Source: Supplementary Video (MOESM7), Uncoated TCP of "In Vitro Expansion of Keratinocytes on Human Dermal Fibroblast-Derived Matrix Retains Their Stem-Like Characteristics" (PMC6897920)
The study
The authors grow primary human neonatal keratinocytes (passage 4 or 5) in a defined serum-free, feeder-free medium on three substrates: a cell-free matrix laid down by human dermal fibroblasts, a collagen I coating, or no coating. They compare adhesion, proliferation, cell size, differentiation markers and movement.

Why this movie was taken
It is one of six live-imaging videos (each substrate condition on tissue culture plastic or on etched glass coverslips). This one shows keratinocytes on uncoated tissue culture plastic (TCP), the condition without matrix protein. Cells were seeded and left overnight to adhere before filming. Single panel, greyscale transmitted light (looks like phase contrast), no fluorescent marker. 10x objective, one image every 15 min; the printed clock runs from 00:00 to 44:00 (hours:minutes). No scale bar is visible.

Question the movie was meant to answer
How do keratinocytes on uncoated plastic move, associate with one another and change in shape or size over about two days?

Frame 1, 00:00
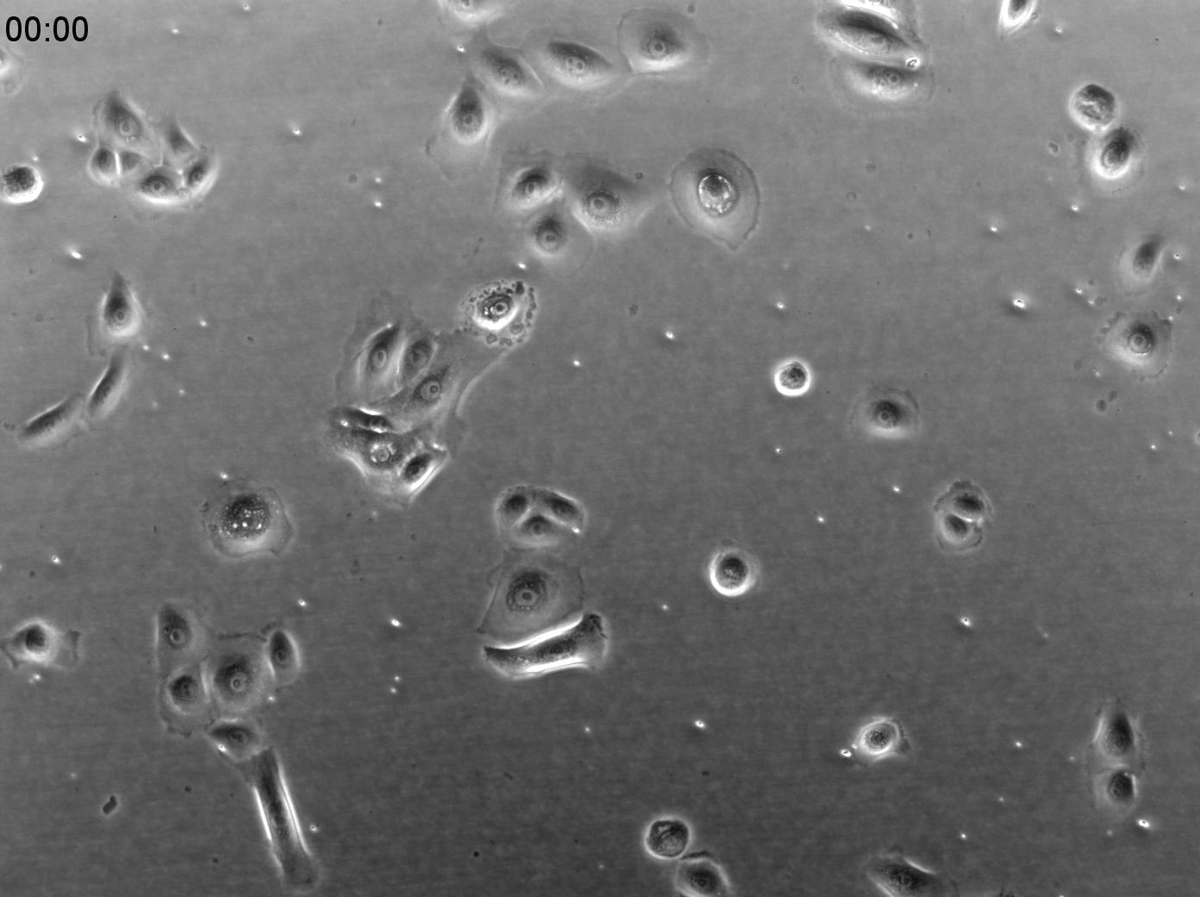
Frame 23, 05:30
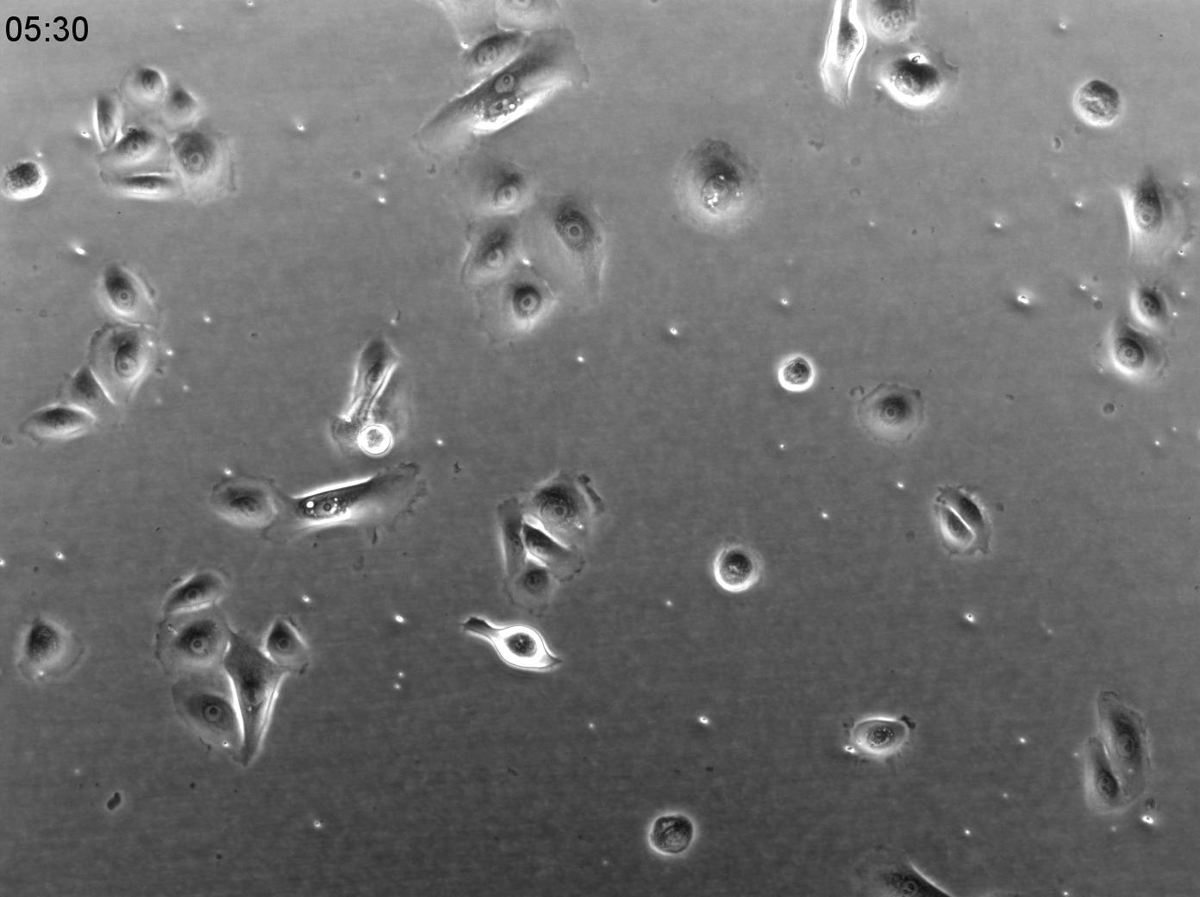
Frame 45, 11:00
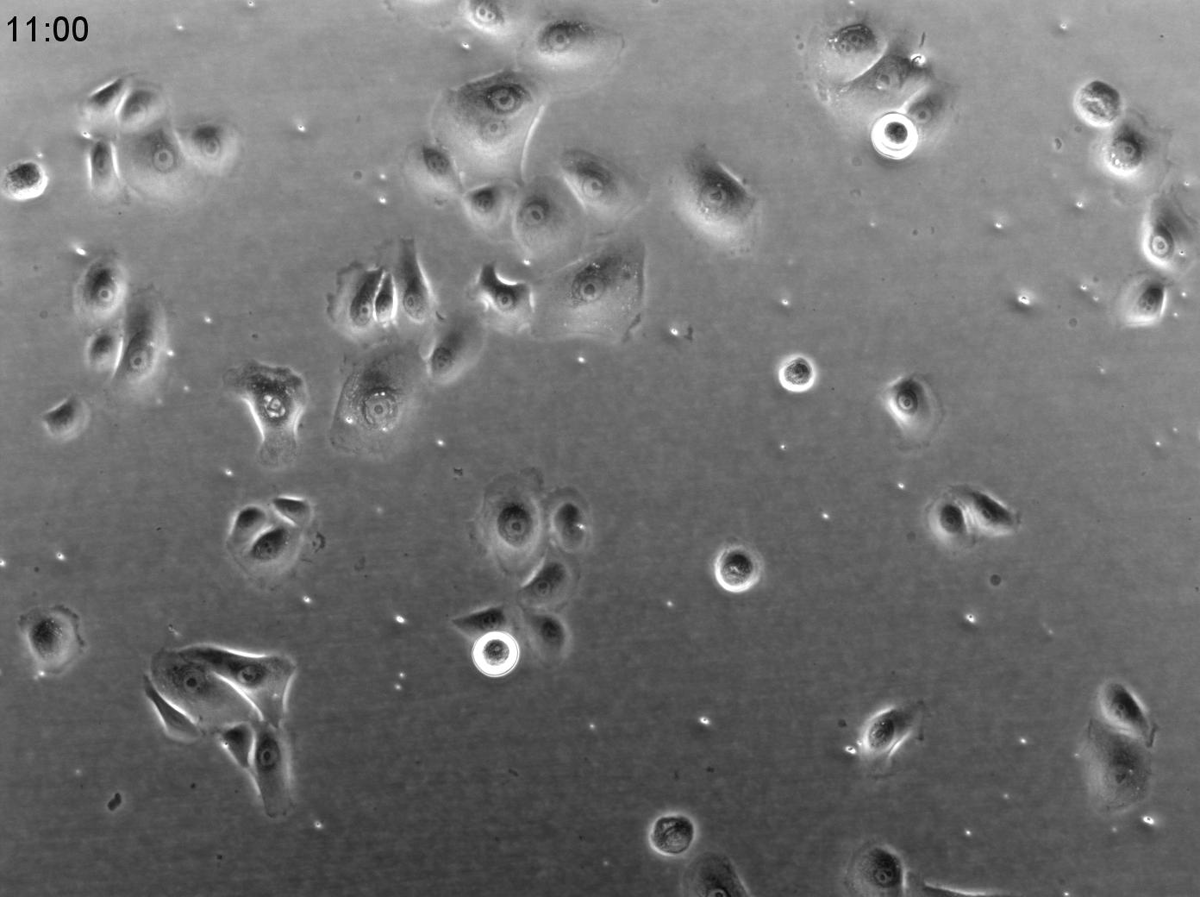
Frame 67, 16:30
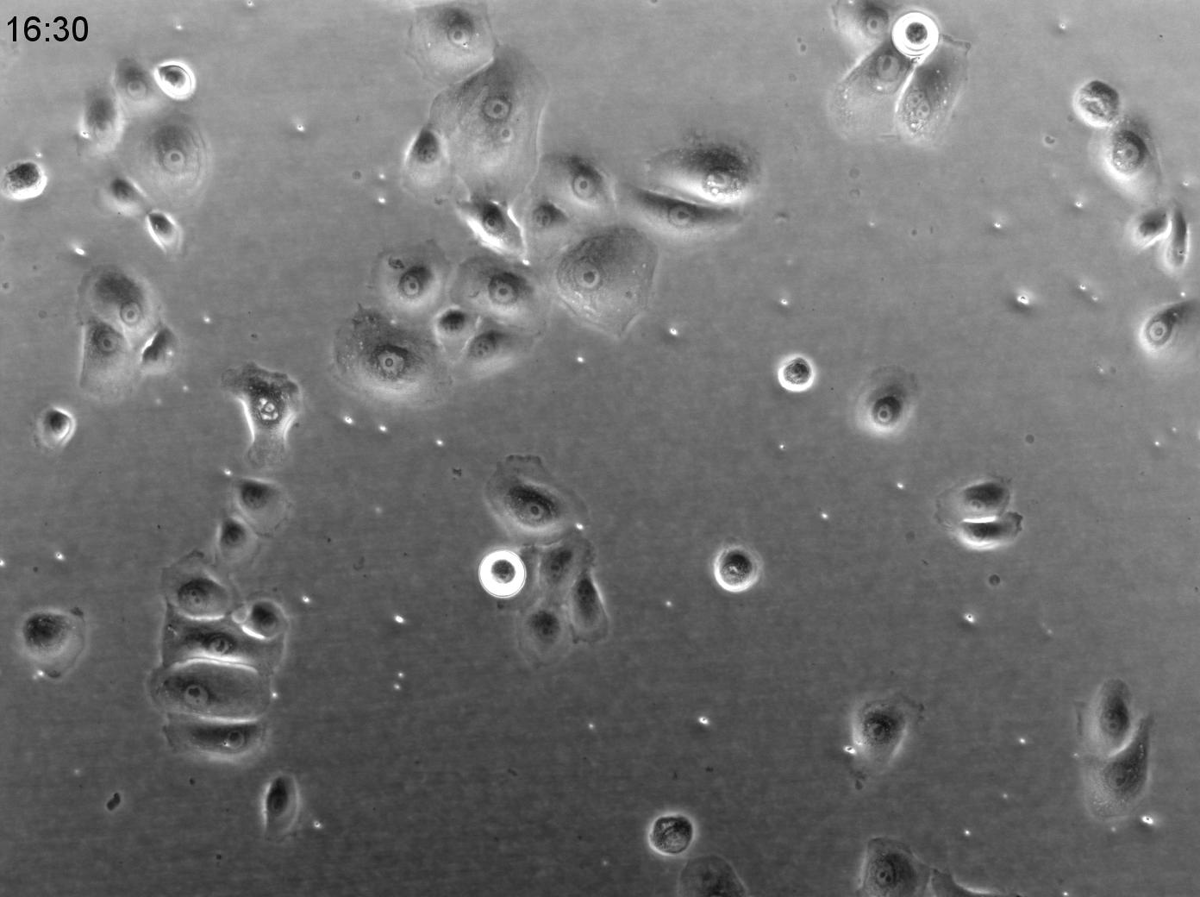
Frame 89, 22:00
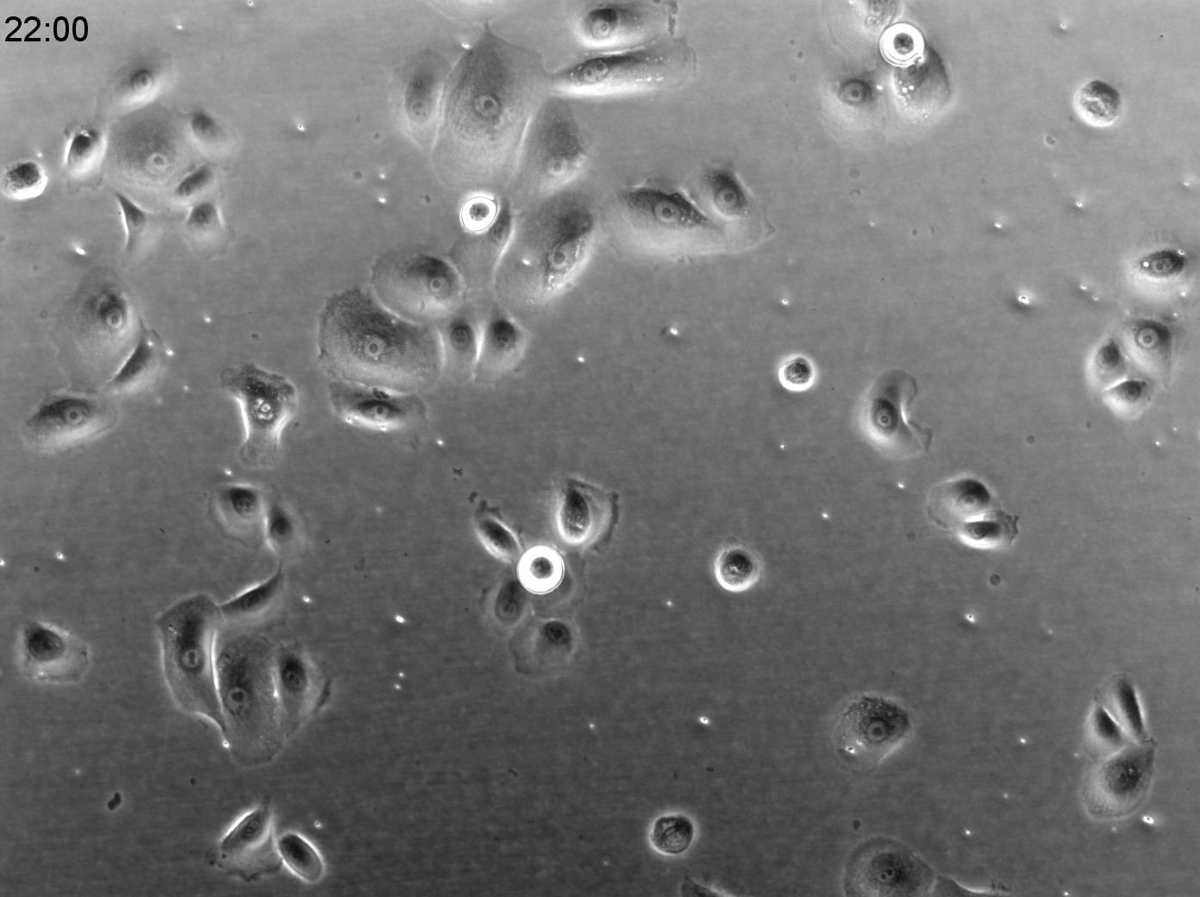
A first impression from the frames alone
Non-dividing spheres follow their own slow route: taut strip, bright oval, then permanent sphere. The notes treat the spheres one by one, but they share a history. The central sphere starts as a taut strip (00:00), becomes a bright spindle-like body (02:30-07:30) and a sphere by about 09:00. The top-right one comes from a stretched cell (about 06:15). The lower-left one goes from taut strip (about 31:15) to angular body (34:30), oval (37:30) and sphere (about 40:00). The small upper-cluster cell rounds, partly re-elongates and rounds again by 22:00. None is seen to split or respread. Confirmed mitotic cells instead round from a spread state and are usually doublets within about an hour. Inference: a slow contractile collapse from a strip is a separate route to permanent loss of adhesion, perhaps because actomyosin tension exceeds what self-made matrix can hold. The route into rounding may therefore predict the outcome. Many strips do respread, so there may be a point of no return at the bright-oval stage.

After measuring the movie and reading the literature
Some skin cells detach slowly, without dividing
On bare plastic, all four skin cells that became lasting non-dividing balls during the movie first spent about six to nine hours as bright, partly attached bodies, whereas about 23 dividing cells split within half an hour of rounding; but one of the four relaxed twice from a full ball, and similar detachment was seen on collagen and bare glass.

First, what went against the claim. The first reader said that none of the four spheres respread. One did, twice: the small upper cell was a full sphere at frame 73, a spindle by 74-79, a sphere at 83-84, a spindle at 86-88, and only then stayed round. In three of the four, rounding reversed at some stage. A fifth cell became nearly round twice and spread again without any strip stage. Strip shape does not mark the fate: at least 3 of about 23 dividing cells were strip-like just before rounding, and a strip lasting over 5 h respread. A further test asked whether a long bright halo marks it. It does not: 58 of 318 bright tracks lasted 2 h or more, and most of the 24 viewed never became spheres. Blind scoring by a second reader was not done.

What remains is a real difference in time course. About 23 detected rounding events split within 15-30 min. Of 51 round-object tracks that begin during the movie, only four last longer than eight frames, and they are the four named cells. Each was bright and partly attached for about 6 to 9 h first. The slow part is this attached stage. The last step is abrupt: in the central cell, one pole let go within one frame and the other by the next. The lower-left sphere was followed for only 5 h, so 'permanent' is not established for it.

The route is not special to bare plastic. One clear case occurs on collagen-coated plastic, two probable on uncoated glass and one probable on collagen-coated glass. Fib-Mat was too crowded to trace.

The simplest explanation is interphase detachment: a cell with few remaining attachments shortens between them and rounds when they fail. The shapes are seen; tension, adhesion, matrix and trigger are untested. Differentiation is a plausible trigger, since the paper finds fewer p63-positive cells on plastic (Fig. 6). The central sphere later bubbled and swelled, as dying cells do.

The source passages read on the videos do not discuss this; Fig. 5A shows bright round cells without comment. The nearest paper opened, PMC10165398, already shows in HeLa cells that partial adhesion loss drives actomyosin rounding, similar to but distinct from mitotic rounding. What is left is a slower, spontaneous, partly reversible example in four keratinocytes: real, small and modestly interesting.

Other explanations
Probabilities overlap, since a trigger and a mechanism can both be true.
Terminal differentiation or senescence as the trigger: about 40%. For: Fig. 6B shows fewer p63-positive cells on TCP than on the coated substrates; restricted adhesion promotes differentiation (PMC3206954, abstract only). Against: no marker in the movie; the small cell is not enlarged.
Cell death first, rounding second: about 25%. For: late bubble and swelling in 1 cell, clearing in another. Against: the central bubble comes about 20 h after rounding.
Pulling or crowding by neighbours: about 15% as a contributor. For: neighbours touch several of the four. Against: the central cell stood mostly clear of them around f13-26.
A true commitment point at the bright-oval stage: about 10%; reversals in 3 of 4 cells speak against it, though none was seen after the final sphere.
Mitotic arrest or failed division: about 5%; no splitting, long polar stage first.
Optical artefact: about 2%; same objects followed continuously.

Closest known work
PMC10165398 (opened by keyword passages) is nearest. Same: interphase rounding distinct from mitotic rounding, set off by partial loss of adhesion with actomyosin remodelling; adhesions slip in interphase, stay in mitosis. Differs: HeLa cells, forced with Accutase, about 15 min. Left as new: spontaneous in keratinocytes, over hours, with reversals, in four cells here.
PMC10935907 (opened by passages): live imaging of keratinocyte division and terminal differentiation; no rounding route in the passages read.
Abstract only: PMC3206954 (restricted adhesion and differentiation), PMC5667932 (commitment in suspension), PMC6934852 (ROCK block in keratinocytes), PMC4649843 (senescent keratinocyte death).

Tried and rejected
Strip shape as predictor: rejected. Mild halo duration as predictor: rejected. Oval or sphere as point of no return: rejected by reversals. Restriction to uncoated plastic: rejected. Substrate rates: not claimed; long round tracks in other movies (8 on collagen plastic, 28 on uncoated glass; a check: 17 new tracks of 9 frames or more on collagen glass) include cells already round, debris and track breaks. First multi-movie script gave no output. Long-track list in a check not used as a rate.

